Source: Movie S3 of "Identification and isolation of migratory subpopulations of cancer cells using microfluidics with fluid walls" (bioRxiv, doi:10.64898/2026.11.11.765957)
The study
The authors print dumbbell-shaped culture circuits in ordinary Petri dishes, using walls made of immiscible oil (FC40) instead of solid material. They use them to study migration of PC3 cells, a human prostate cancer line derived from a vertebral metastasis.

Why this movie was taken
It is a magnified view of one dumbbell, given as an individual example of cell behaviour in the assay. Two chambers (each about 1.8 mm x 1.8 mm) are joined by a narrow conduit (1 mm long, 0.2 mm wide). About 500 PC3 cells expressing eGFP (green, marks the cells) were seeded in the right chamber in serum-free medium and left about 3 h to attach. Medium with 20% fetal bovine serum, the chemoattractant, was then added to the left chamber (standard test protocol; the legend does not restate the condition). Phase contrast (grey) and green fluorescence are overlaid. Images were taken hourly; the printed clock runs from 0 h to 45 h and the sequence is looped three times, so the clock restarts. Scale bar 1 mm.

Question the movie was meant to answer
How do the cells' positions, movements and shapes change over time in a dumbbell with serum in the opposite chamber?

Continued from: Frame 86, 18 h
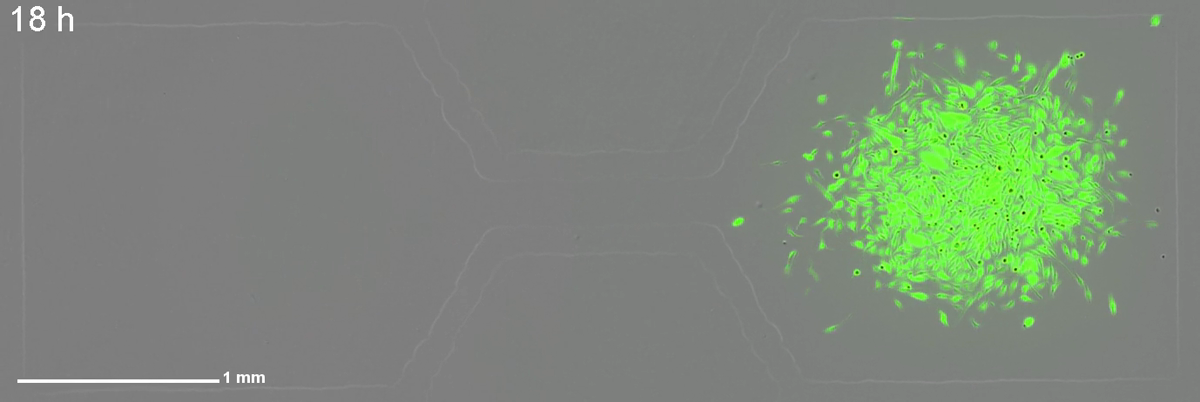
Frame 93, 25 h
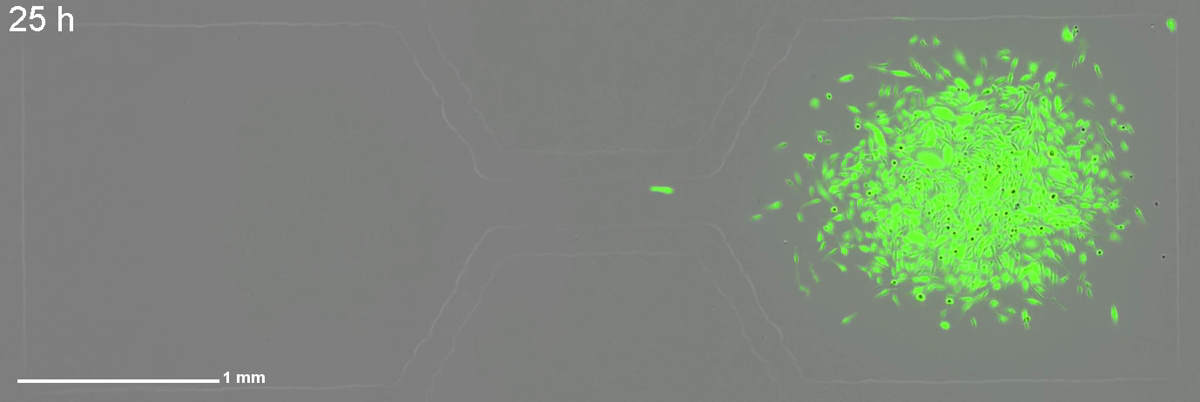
This is a replay of 18–25 h, and it shows the scout PC3 cell polarising along its own path before it aligns with the conduit. It enters as a compact body and by 21 h stretches obliquely, in the direction it is crossing the channel. By 24–25 h it swings round to lie along the conduit, apparently before reaching the opposite wall. I earlier offered confinement as a possible cause of the stretching. Elongation oblique to the walls suggests instead that an internal front–rear axis formed first, with walls or the gradient probably steering it later.

Near the conduit-facing rim, a cell round at 18–19 h becomes a touching pair at 20 h and flattens by 21 h, good evidence of completed mitosis. By contrast, a second broad cell appears beside a large flat one by 21 h without that neighbour rounding, so spreading or uncovering is likelier than division. The rim still scatters on several sides.

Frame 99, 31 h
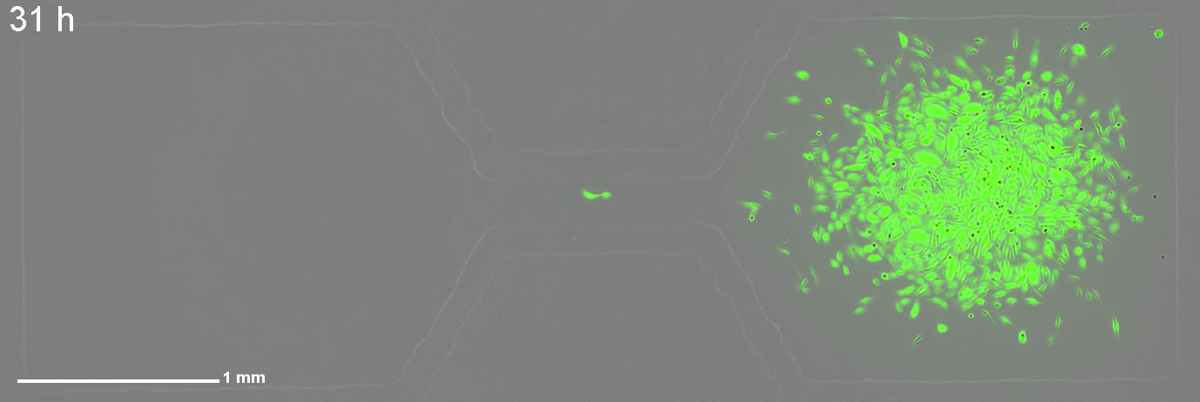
This replay of 25–31 h shows how the scout PC3 cell crawls: its rear advances fairly steadily at about 40–70 µm/h, while its front is the unstable end. The front extends until 28 h, drawing the body out to nearly 0.2 mm. By 29 h it has pulled back roughly 60 µm while the rear keeps coming, halving the cell's length, and then the front re-extends past its old position. A rear that fails to detach would have held the body back instead, so collapse of a weakly attached protrusion fits best, perhaps through myosin contraction along the whole cell. A new front forming on the same side suggests that polarity outlasts the protrusion, through internal memory or the serum gradient.

At the mouth, the follower edges forward until about 28 h, then slips back beside other cells, so its front does not recover in the same way. Two dark bodies near the far end wall barely move, which gives no sign of bulk flow there.

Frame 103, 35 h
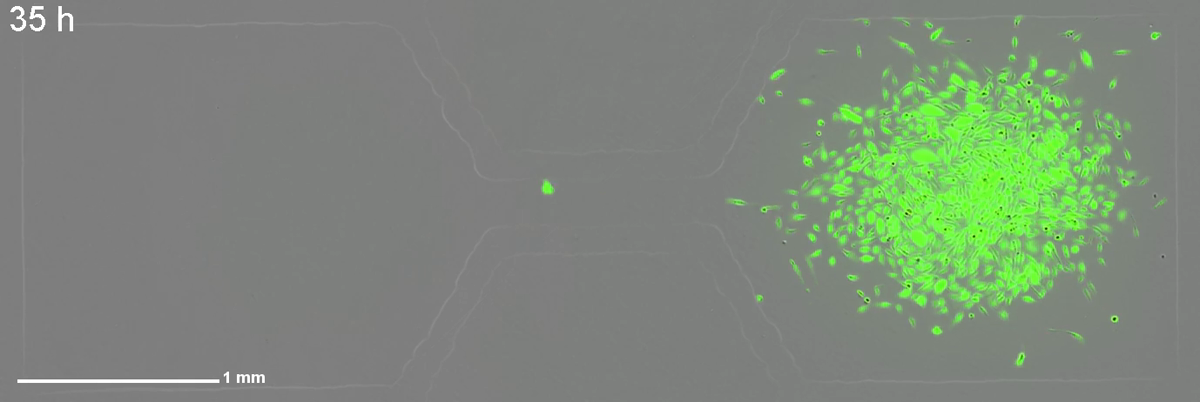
This replay of 31–35 h shows the scout PC3 cell crawling fast but steering poorly. After turning obliquely by 32 h, it holds roughly 110–130 µm/h along its path. It nears one conduit wall at 33 h, then between 34 and 35 h crosses almost directly to the other: progress toward serum drops while total movement does not. Motility and direction therefore separate in this cell. Protrusion probably stays active while the front is repositioned, perhaps after wall contact or because the gradient steers only weakly.

At the mouth, the follower makes only about 15–20 µm/h despite its thin, extended body, so elongation alone does not predict speed.

Near the conduit-facing rim, a large spindle cell draws in its ends gradually from 33 to 35 h. It may be the cell that later rounds; such slow shortening alone does not distinguish mitosis from adhesion loss.

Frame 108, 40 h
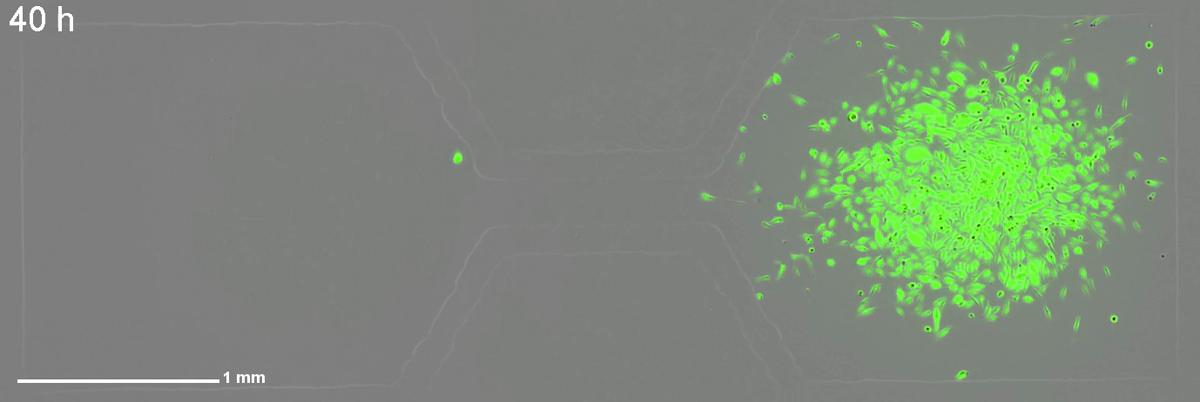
This is a replay of 35–40 h, and it suggests that the scout PC3 cell began its exit turn before it reached the serum chamber. The sideways crossing at 35 h is undone at once: the cell veers back to mid-conduit by 36 h, then curves obliquely toward the near wall, rounds the exit corner at 38–39 h and turns more sharply beside the slanted wall. It keeps roughly 90–115 µm/h throughout, so its motor machinery stays active while its front is repeatedly re-aimed. I earlier linked the turn to a shallower gradient outside; a wandering front, later guided by the corner, now fits as well.

The follower pauses for an hour or two, then enters the mouth at about a third of that speed. A long-bodied rim cell creeps outward, away from the conduit.

The large spindle cell stays extended to 37 h, then collapses to a sphere within an hour and is still round at 40 h. Such abrupt rounding suits mitosis or sudden detachment.

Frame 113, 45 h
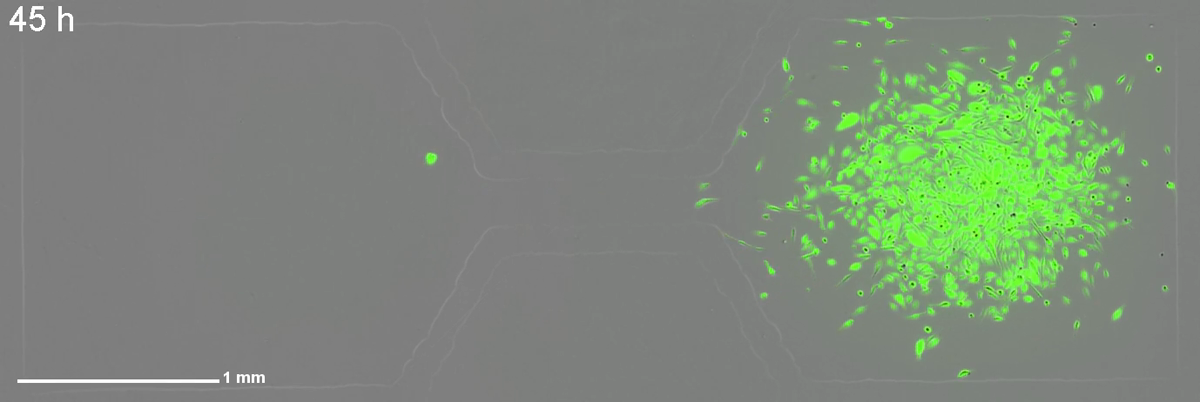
This is a replay of 40–45 h, and it follows the large spindle cell near the conduit-facing rim through recovery: round at 40 h, it becomes lobed at 41 h with two or more dark masses inside, and respreads by 42 h as one broad cell that stays flat and single to 45 h. I had kept death or detachment open. Death is now unlikely, and three to four hours of rounding with no visible daughters suggests mitosis without completed cytokinesis, or loss and recovery of adhesion. The lobing could be a cleavage attempt or surface blebbing; nothing here marks the chromosomes. Failed division is one way the colony's very large, possibly polyploid cells could arise, although a daughter hidden among neighbours cannot be excluded.

The scout lengthens along the slanted wall at 41 h, then along its new heading into the chamber by 42 h. It therefore re-forms its front within an hour before slowing and rounding.

At the mouth, the follower backs up while another cell comes in beside it. Along the opposite wall, a cell draws out into a very thin strand, probably because its rear stays anchored.

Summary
PC3 cells crawl as weakly attached individuals, probably by actin-driven protrusion and myosin-driven retraction. Growth and death alter their numbers, and serum diffusing through the conduit could bias their direction. From 0 to 10 h the compact colony loosens on all sides while many cells round and some divide. From 13 h one scout crawls persistently, reaching the conduit mouth at 18 h and leaving into the serum chamber at about 38 h. It covers about 0.57 mm between 25 and 35 h, with a frequently re-aimed front, then slows and rounds by 45 h. Followers hesitate at the mouth until 45 h. Four cells then occupy the conduit by 56 h, where two newer arrivals overtake the first follower at nearly 60 µm/h, the scout's own pace there. Meanwhile the scout wanders across the front of the exit. By 66 h the leading conduit cell nears the exit, the first follower has slipped back, and the scout has re-entered the chamber. From about 45 h the colony changes most: its core thins, rounded cells more than double and stay round longer, and dark bodies accumulate. Later loops repeat the same experiment.

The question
The movie answers the descriptive question clearly for positions and partly for movements and shapes, because hourly images blur cell identities and short events. The colony's centre does not shift, but after 25 h its rim extends farther toward the conduit than away from it, by about 0.13 mm at 56 h. A small minority enters the conduit: one cell at 25–35 h and a file by 56 h. Migrating cells switch between elongated and compact shapes, and cells round and respread throughout. The movie does not establish chemotaxis. Only the scout has crossed by 66 h, it wanders afterwards, and other cells move persistently away from serum. Five sister dumbbells selected for a migrating cell also send a few cells into the conduit or beyond, but their rims are not consistently biased. Dispersal, wall guidance and chemotaxis all remain possible without a no-serum control.

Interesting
First, the scout keeps crawling after it loses direction: it crosses, rounds, moves across the exit by 56 h and turns again. Speed and steering may be controlled separately, with steering failing in near-uniform serum. The path is clear, but the cause is a guess. Imaging a fluorescent tracer with tracked cells, or equalising serum, would test it.

Second, a large spindle cell rounds at 38 h, becomes lobed at 41 h and respreads by 42 h as one broad cell. Cytokinesis failure could generate the large, possibly polyploid cells. Confidence is low to moderate, because detachment or a hidden daughter is possible. A histone reporter with images every few minutes would decide.

Third, the scout never visibly divides from 13 to 66 h, and by about 30 h its total eGFP signal is roughly three times that of a typical isolated rim cell, so its brightness is not just compactness. Pioneers may be a distinct subpopulation. In other work, enlarged, non-dividing PC3 cells induced by cisplatin moved more directly than their parents and, unlike them, responded directionally to a 0–20% serum gradient; such cells also occur at low numbers in untreated cultures [PMC10338627]. Confidence is low: it is one cell, its DNA content is unknown, and dimmer, smaller cells later match its early conduit speed. Many dumbbells, DNA-content sorting, and re-testing recovered crossers would show whether the trait is stable.

